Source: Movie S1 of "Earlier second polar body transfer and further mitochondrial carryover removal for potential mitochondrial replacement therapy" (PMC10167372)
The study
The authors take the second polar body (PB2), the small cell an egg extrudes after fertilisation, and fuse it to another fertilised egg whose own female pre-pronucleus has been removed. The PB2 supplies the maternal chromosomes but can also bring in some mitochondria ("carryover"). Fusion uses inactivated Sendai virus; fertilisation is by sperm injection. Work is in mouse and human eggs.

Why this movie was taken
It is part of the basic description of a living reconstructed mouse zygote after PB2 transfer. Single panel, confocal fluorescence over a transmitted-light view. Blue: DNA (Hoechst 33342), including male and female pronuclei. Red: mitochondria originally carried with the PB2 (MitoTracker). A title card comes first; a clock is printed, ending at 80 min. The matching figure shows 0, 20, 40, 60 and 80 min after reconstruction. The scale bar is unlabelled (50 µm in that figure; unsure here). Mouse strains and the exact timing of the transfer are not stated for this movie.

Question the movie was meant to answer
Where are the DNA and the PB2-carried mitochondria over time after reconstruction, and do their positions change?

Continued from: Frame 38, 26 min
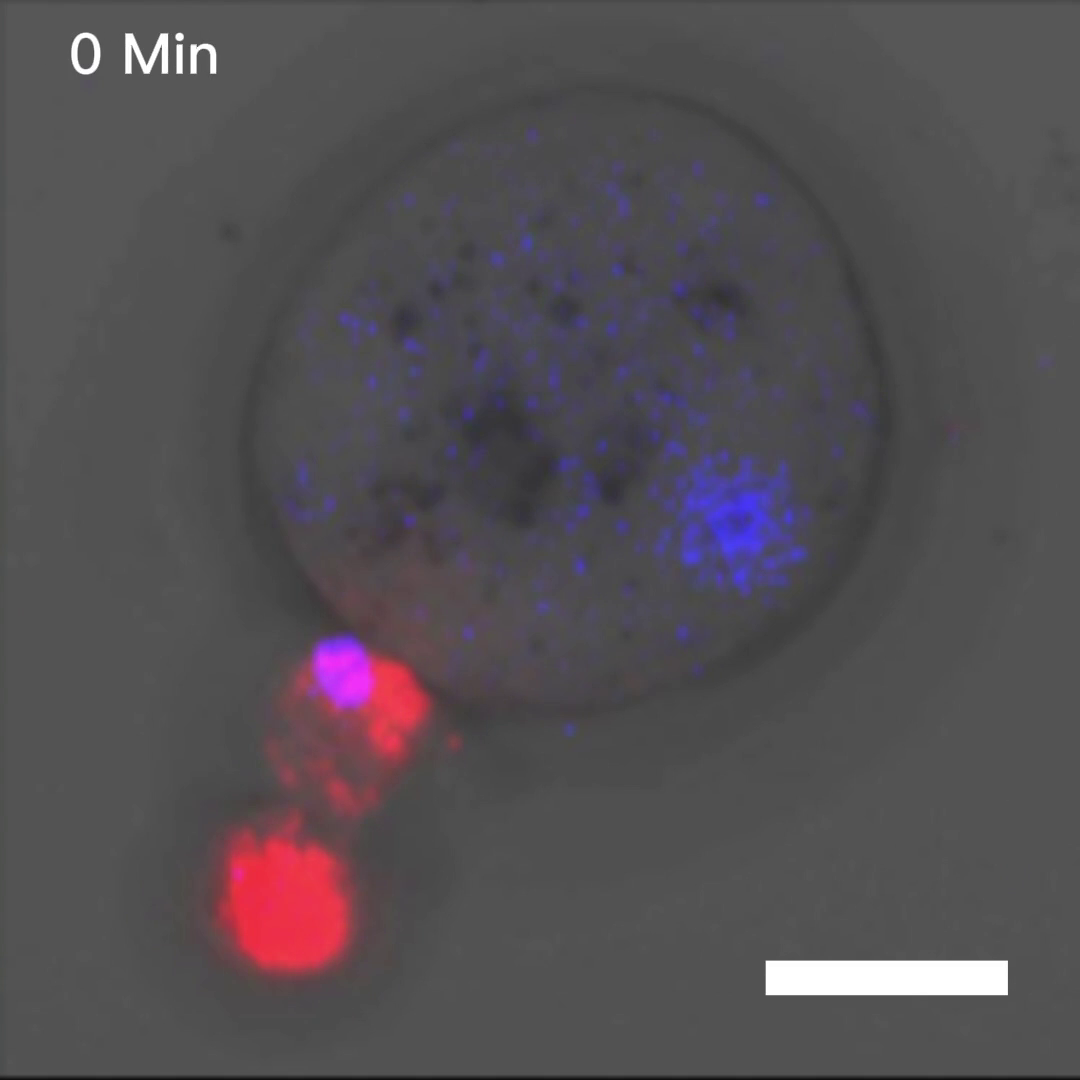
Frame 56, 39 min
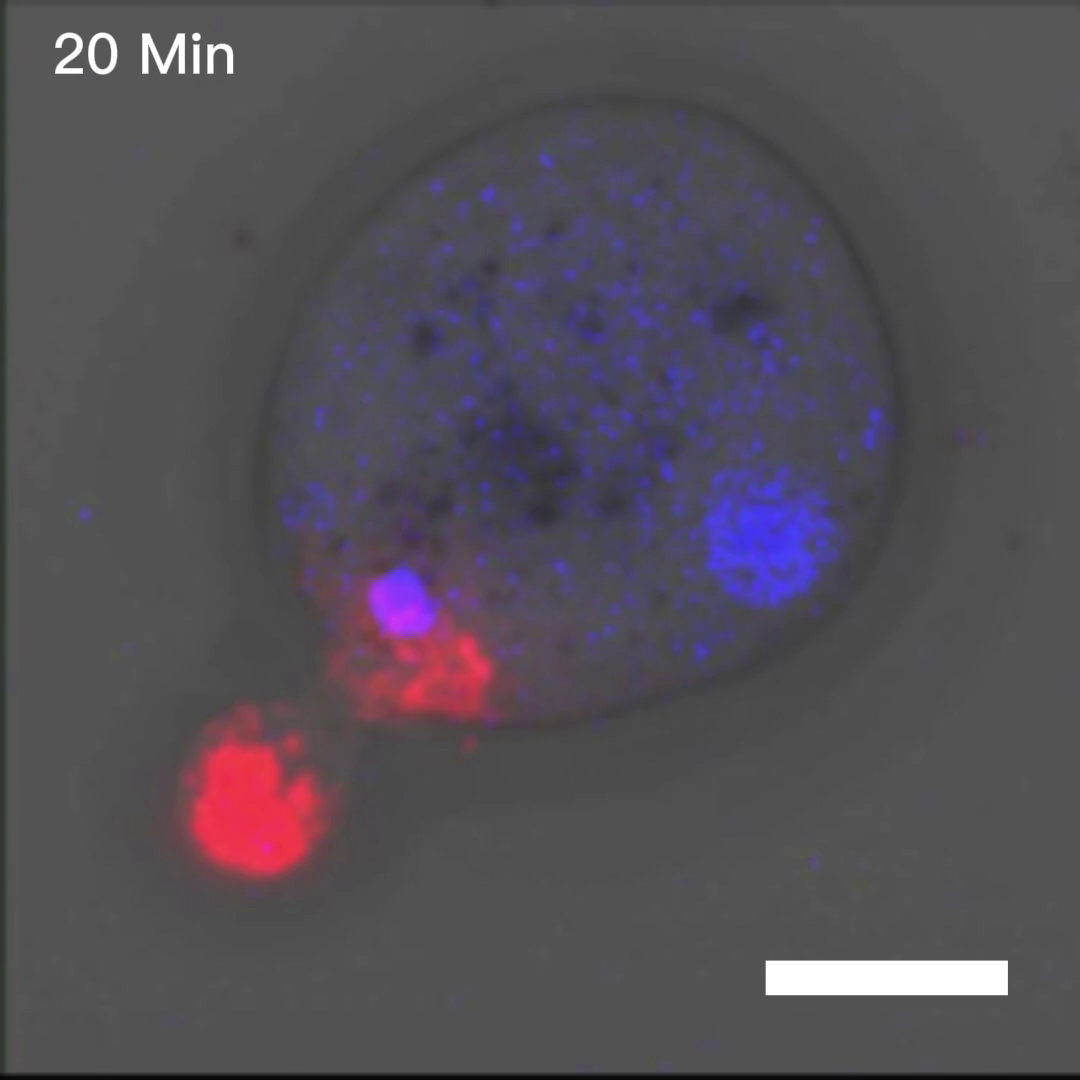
Fusion is now essentially complete: within 20 clock minutes the egg has absorbed the polar body, whose separate bulge is gone and whose former contact site is a blunt shoulder in the egg's outline. This fits the 15–20 min the authors state for fusion in their operation movie. Once a fusion pore widens, surface tension tends to empty the smaller cell into the larger one, so the maternal chromatin's entry is probably mostly absorption rather than migration along the cytoskeleton.

The chromatin remains dense and about 8 µm across, so it has not visibly decondensed. It lies deeper than most of the MitoTracker-labelled mitochondria, as expected if the polar body entered without turning, since its chromatin already faced the egg. Its weaker MitoTracker overlap suggests the two are beginning to separate. Granular signal inside the egg now shows organelle transfer, beyond the earlier haze.

The presumed paternal chromatin has widened from about 12 to 14 µm, consistent with a pronucleus beginning to swell; male pronuclei grow from about 10 to 24 µm in ordinary zygotes (PMC7864974). Hoechst signal also rose across the whole egg, so dye uptake or focus could contribute. The outer MitoTracker-rich body has been drawn closer but remains outside. It holds more label in this plane than the zygote does, so its mitochondria should not be counted as carryover.

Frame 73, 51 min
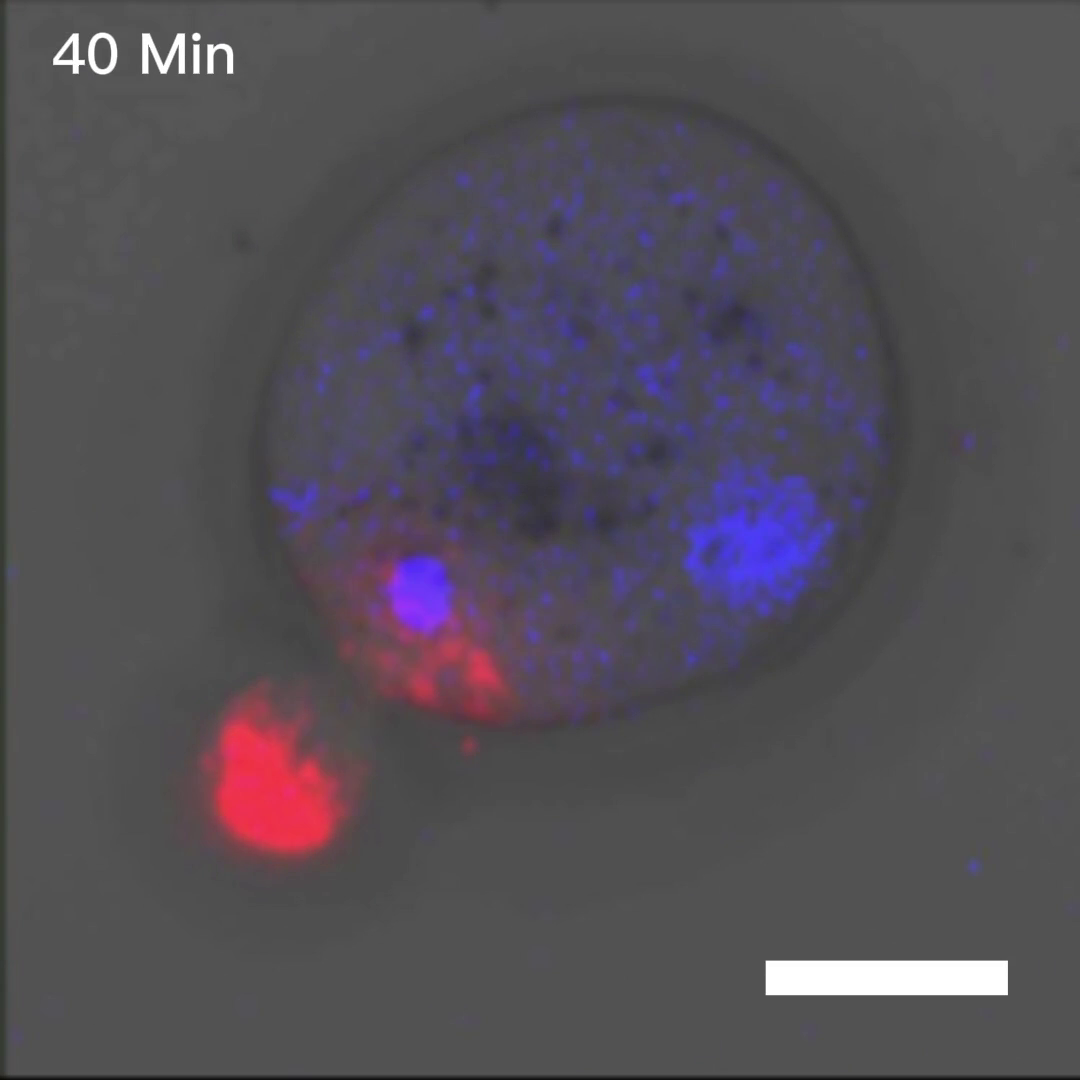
The zygote is now rounding up after fusion: the blunt shoulder left by the absorbed polar body has flattened, probably as cortical tension pulls the merged surface smooth. The labelled mitochondria inside are probably spreading. Their bright granular patch has less than half its former area but still hugs the cortex at the entry site, while fainter MitoTracker signal reaches around the chromatin, to about 9 µm under the rounded surface instead of 6. Total label in the plane falls much less than the bright patch, which fits redistribution better than loss. The outside body also shows slightly less label, so a small change of focus probably adds to the dimming.

The maternal chromatin has moved only 3–4 µm inward, about half its own width, and overlaps less with MitoTracker. This supports it parting from most of its mitochondria, but the smoothing cortex could account for such a small shift. The same shift brings the two chromatin sets from about 48 to 44 µm apart. The maternal set remains condensed, with no visible pronucleus.

The presumed paternal chromatin stays near its cortex at the same overall size but with a more irregular outline, so a smooth-edged pronucleus cannot be claimed.

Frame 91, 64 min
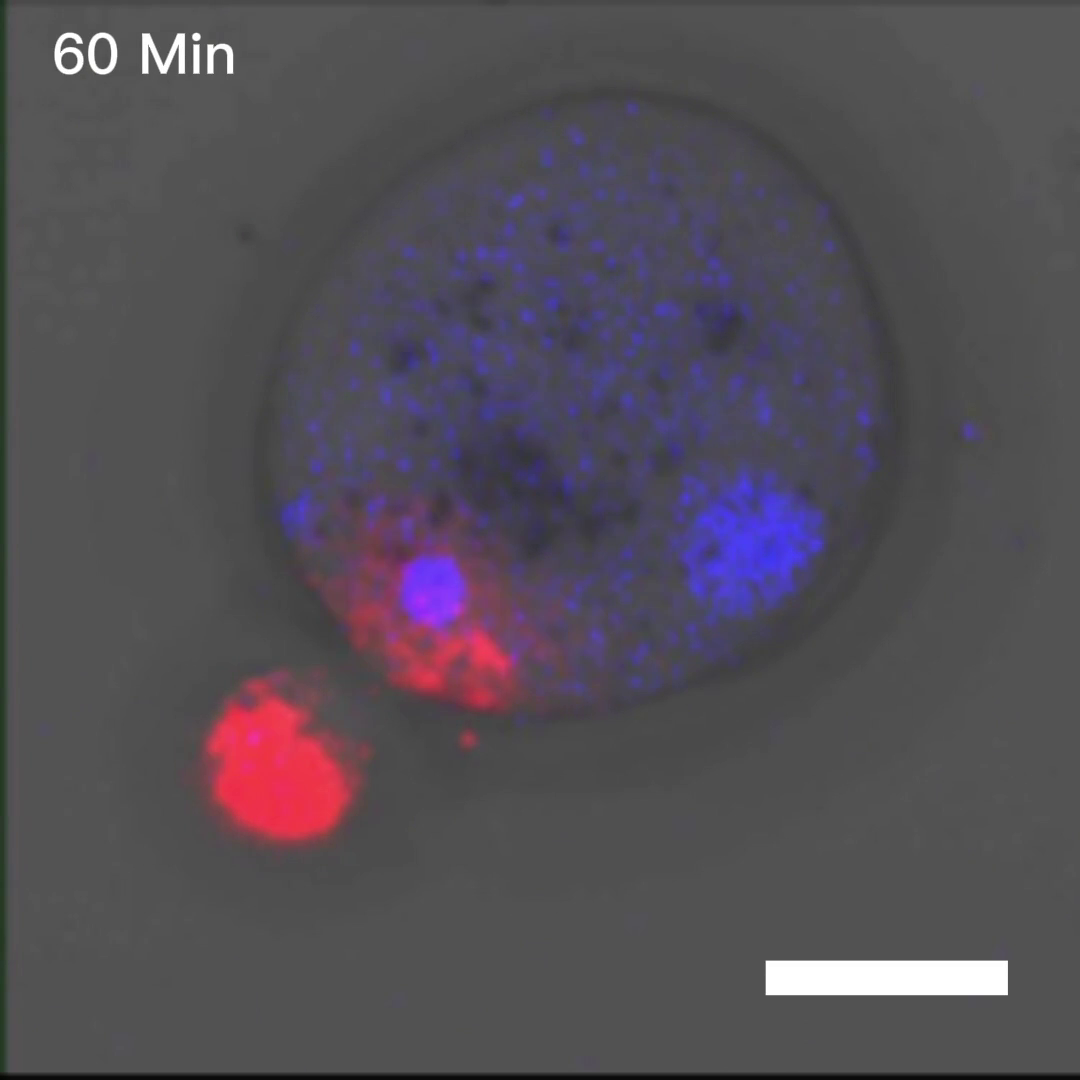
The polar body's mitochondria remain regional in the zygote: by 60 min on the clock, granular MitoTracker signal forms a broader crescent under the entry cortex and reaches around the maternal chromatin, to about 11 µm beneath the surface. Some may be spreading inward through cytoplasmic flow or motor transport. The bright part of the patch has doubled in area again, however, and the outside body looks fuller by about a quarter at the same moment, so a change of focal depth has probably brought more of both into view. Most of the egg's cytoplasm still lacks clear label, so mixing is far from complete.

The maternal chromatin is rounder but still compact, and it has barely changed its distance from the egg's centre. A rounder outline could precede decondensation, or the mass may simply have turned. The presumed paternal chromatin is loose but more evenly rounded, and stays near its cortex. The two sets are only about 2 µm closer than at 40 min, but this continues the same trend: they are now about 42 µm apart, against 48 µm at 20 min. That is a modest approach around the periphery, not yet pronuclear migration to the centre.

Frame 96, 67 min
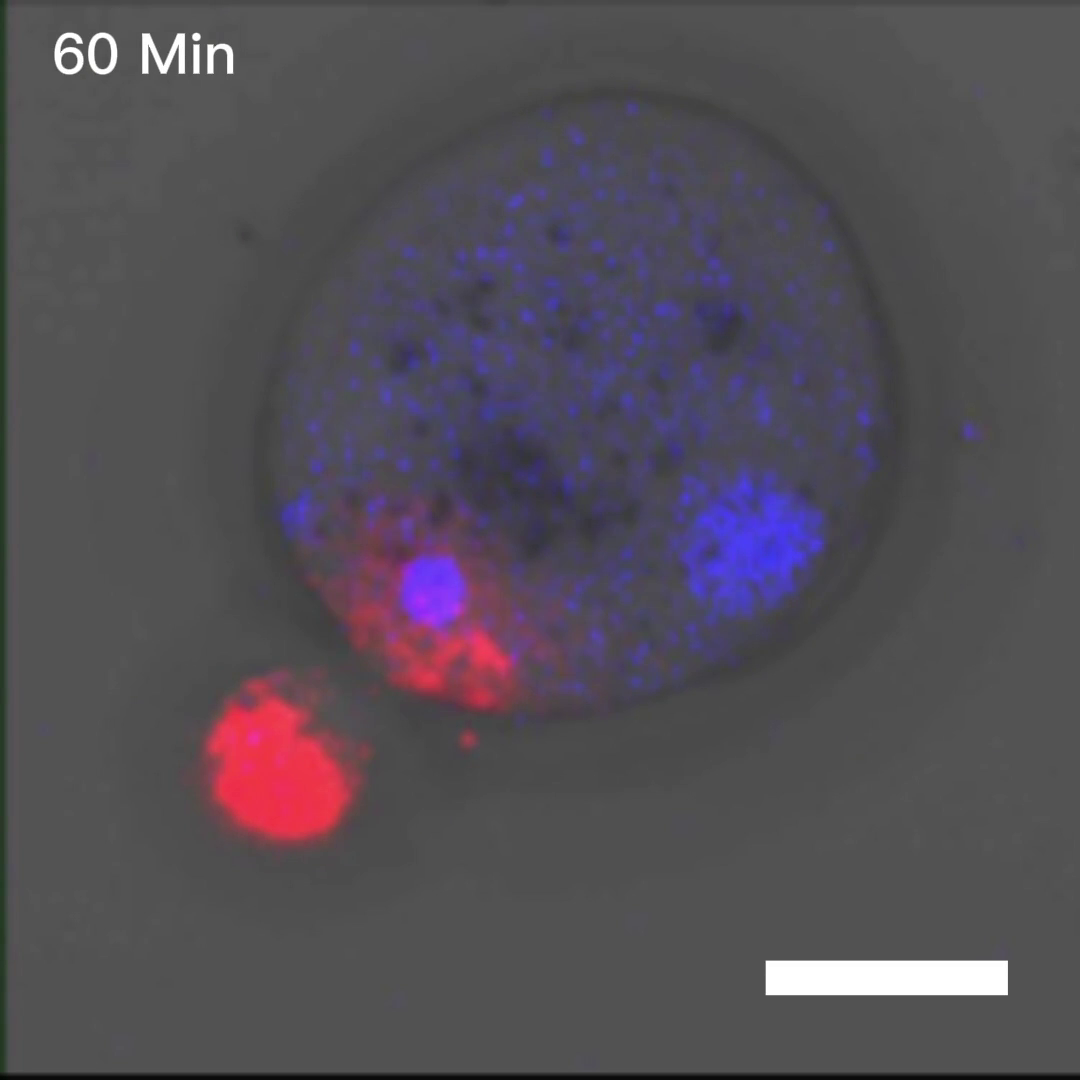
The zygote shows no new biology here: the clock still reads 60 min and this is the same image held on screen. The unchanged positions of both chromatin sets and the MitoTracker crescent are therefore not evidence that they have settled, nor do they tell us whether transport is slow.

The held view does refine the current state. MitoTracker signal overlaps the compact maternal chromatin as well as surrounding it, so some polar-body mitochondria probably lie just above or below it; a single plane cannot show whether they are attached to it or merely nearby. The presumed paternal chromatin is still granular and has no smooth nuclear edge, so a completed pronucleus cannot be claimed. A small Hoechst-positive patch also sits at the cortex beside the crescent. A similar cluster of specks was near this place before fusion, so the patch probably belongs to the egg, not to the polar body's chromatin. It could be clustered mitochondrial DNA or trapped dye and should not be counted as a third pronucleus.

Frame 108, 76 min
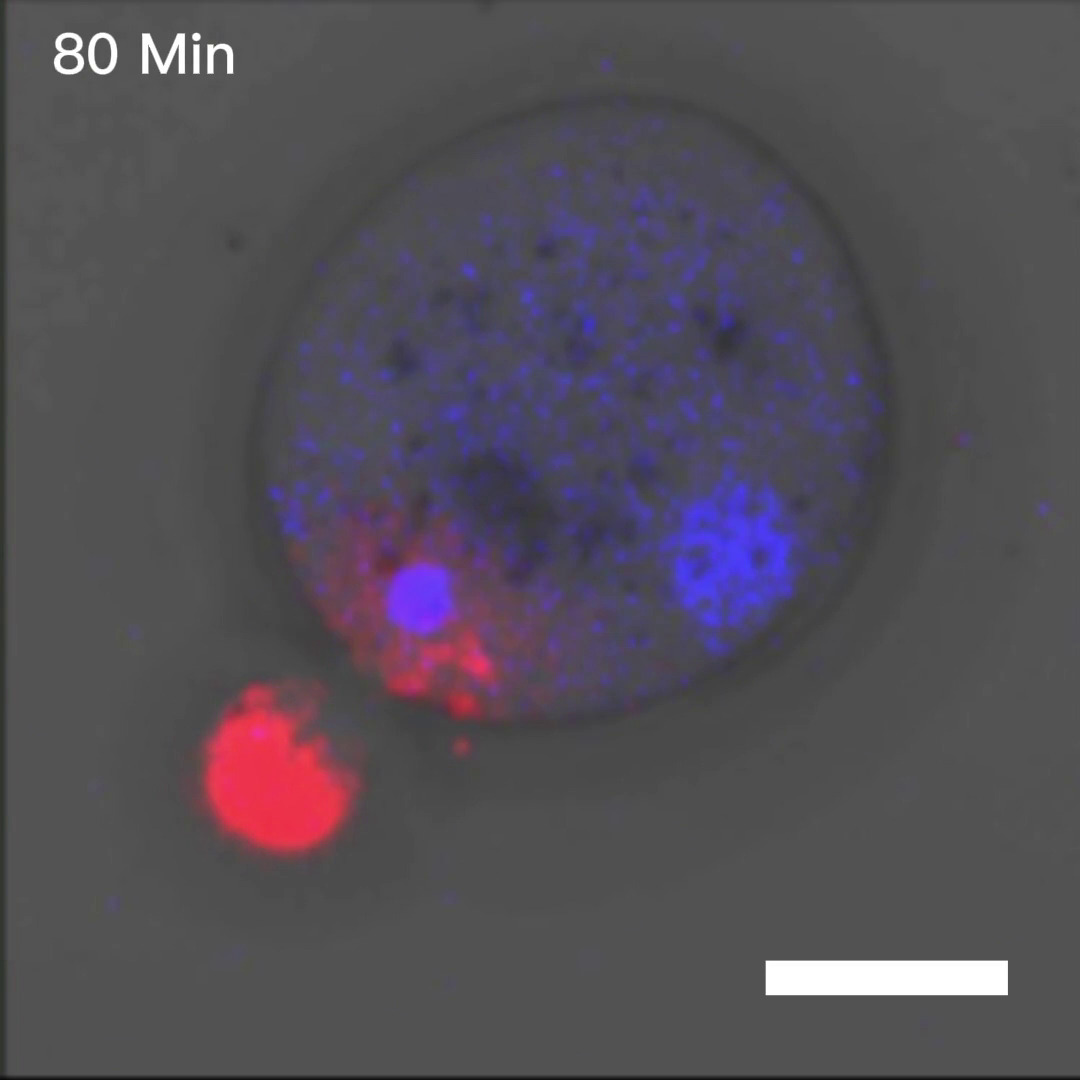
By 80 min the zygote still holds its two parental chromatin sets well apart. Both have shifted slightly, but part of this is drift of the whole egg, and the gap is only about 1 µm narrower than at 60 min. Over the hour since absorption, though, it has narrowed from about 48 to 41 µm, more than half of that while the merged surface rounded up. Since 40 min neither set has come appreciably nearer the egg's centre, so this is a small approach around the periphery, and pronuclear convergence at the centre has not been shown.

The maternal chromatin stays compact, still about 8 µm across, while the presumed paternal chromatin has opened into a network about 16 µm wide with Hoechst-poor gaps. This fits continued decondensation; some gaps may be the small nucleolus precursor bodies typical of new pronuclei (PMC6101414), though a different optical plane could also change the texture.

The polar-body mitochondria remain regional: MitoTracker granules still cluster under the entry cortex, with a dimmer crescent and faint haze reaching as far inward as before. Because the crescent has dimmed again while the outside body stays bright, the fuller crescent at 60 min probably owed something to focus. Slow dispersal or dye loss could contribute.

The small cortical Hoechst patch persists, slightly weaker and more scattered. If the mitochondrial clustering lasted until cleavage, carryover might be shared unequally, but the movie does not reach division.

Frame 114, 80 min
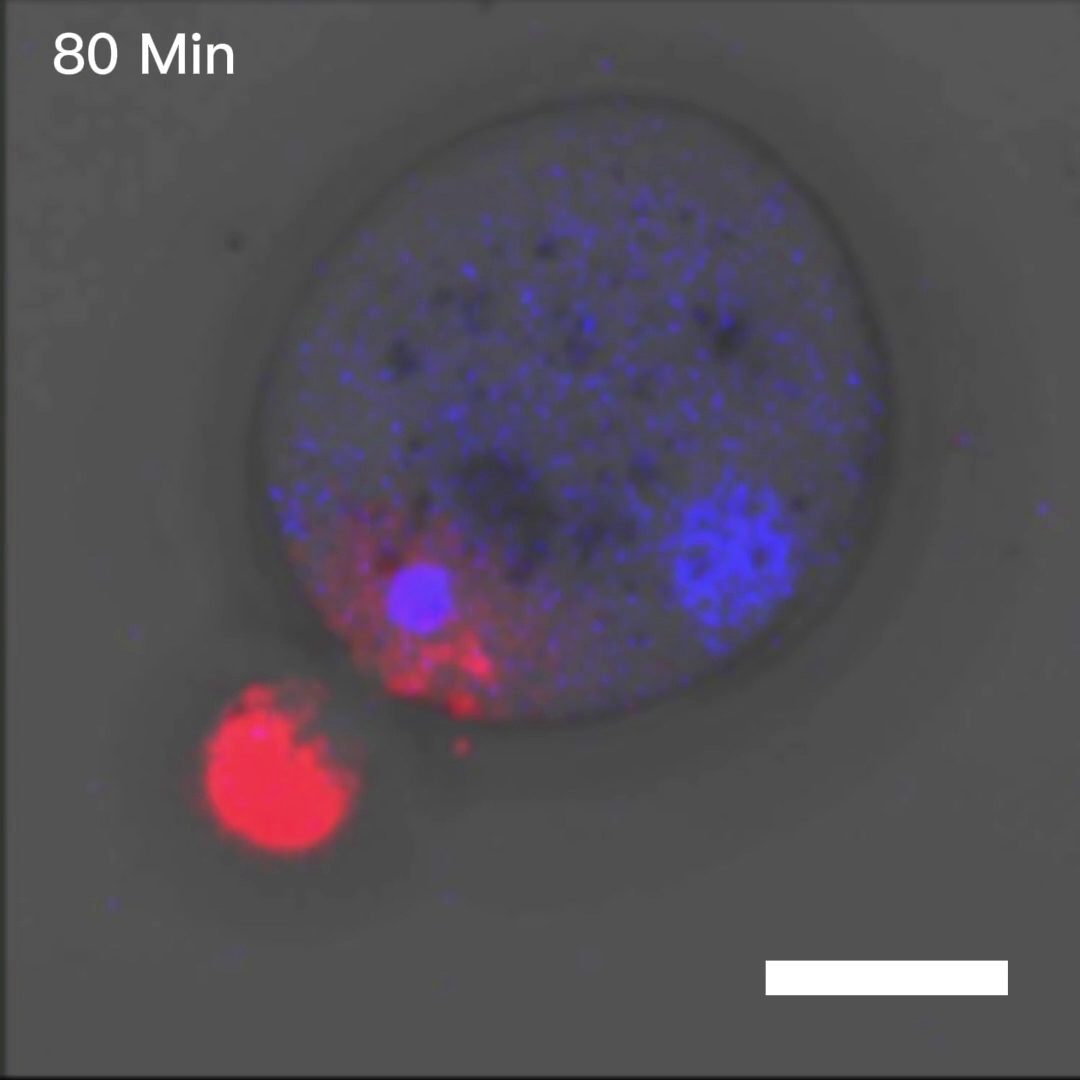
The zygote shows no further change: the clock still reads 80 min and this is the same image held to the end, so the stillness says nothing about how stable either chromatin set or the mitochondria are.

The movie therefore ends with an asynchronous zygote. The paternal set, as presumed, is an open network about twice as wide as the polar-body set, which is still compact, although both now share one cytoplasm. The polar-body chromatin entered later and probably needs longer to take up egg factors that loosen chromatin and build a nuclear envelope.

As for position, the clear movement is the maternal chromatin and its mitochondria entering the egg during fusion. Afterwards the two chromatin sets come only about 7 µm closer in the imaged plane and end some 41 µm apart, while the MitoTracker-labelled mitochondria stay mostly near the entry site, with limited inward spread. The brightly labelled outside body is never taken in. Movement of the pronuclei to the centre, and any sharing of carryover between daughter cells, lie beyond what was recorded.

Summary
The egg and polar body fuse, bringing polar-body chromatin and mitochondria into a cytoplasm that already holds the presumed paternal chromatin. At −20 min on the printed clock the polar body lies against the egg, with faint MitoTracker haze already beneath the contact, and at 0 min both are almost unchanged. By 20 min the egg has absorbed the polar body, probably as surface tension emptied the smaller cell into the larger, and granular MitoTracker signal appears inside. A second MitoTracker-rich body, probably the leftover cytoplasm seen on transferred polar bodies in the authors' operation movie, stays outside throughout. The merged surface rounds up by 40 min.

Taking the egg as about 80 µm wide (a 50 µm scale bar would make it over 120 µm, too large for a mouse), the maternal chromatin stays about 8 µm across from entry to 80 min. The presumed paternal set widens from about 12 to 16 µm into an open network near its own cortex. MitoTracker-labelled mitochondria remain mostly under the entry cortex, their signal reaching about 6 µm deep at 20 min and 11 µm by 60 and 80 min; the crescent looked fullest at 60 min, perhaps partly through focus. Known cytoskeletal transport could move both chromatin sets and the mitochondria, but this movie does not show which forces act.

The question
The movie answers this partly. Between 0 and 20 min the polar-body DNA and labelled mitochondria clearly move from outside the egg to inside it. From 20 to 80 min both stay near the entry site, while some label spreads inward around the chromatin. The two chromatin sets come modestly closer, from about 48 to 41 µm apart. More than half of that comes by 40 min as the surface rounds up, and afterwards neither set moves appreciably nearer the egg's centre. In ordinary zygotes the male pronucleus moves inward at about 0.4 µm/min in its first half hour (PMC7864974), and nothing that fast is seen here. "Migration" is therefore supported for entry and weakly for a slow approach, but not for meeting at the centre. One zygote, one plane, 20-min sampling, egg drift and possible focal changes limit the answer; parental identity is inferred from position.

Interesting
First, the maternal chromatin stays compact for at least an hour after entry while the presumed paternal set is open. The polar-body set may need longer to acquire decondensation and envelope factors. The difference is clear, its cause uncertain; longer imaging with labelled histone and lamin or nuclear-pore markers would test it.

Second, the MitoTracker haze is in the egg from the first image, before any granular signal, and hardly changes before absorption. Dye may have passed at contact or been taken up separately; MitoTracker can move between cells without mitochondria (PMC13030966), so haze could overstate carryover. Its confinement to the egg argues against in-plane glow, but light from another depth remains possible. Mitochondria carrying a genetically encoded fluorescent protein, plus a separate soluble tracer, imaged in z-stacks, would distinguish these.

Third, labelled mitochondria remain clustered by the entry cortex, while the body left outside holds more label in this plane than the zygote. Removing such leftovers, as the authors do about an hour after fusion in their operation movie, would keep those mitochondria out of the embryo. For those inside, slow mixing or cortical retention could bias inheritance at cleavage. Clustering to 80 min is fairly secure, its cause and persistence unknown. Following zygotes through division, perturbing actin or microtubules, and measuring donor mtDNA in each blastomere would test this.

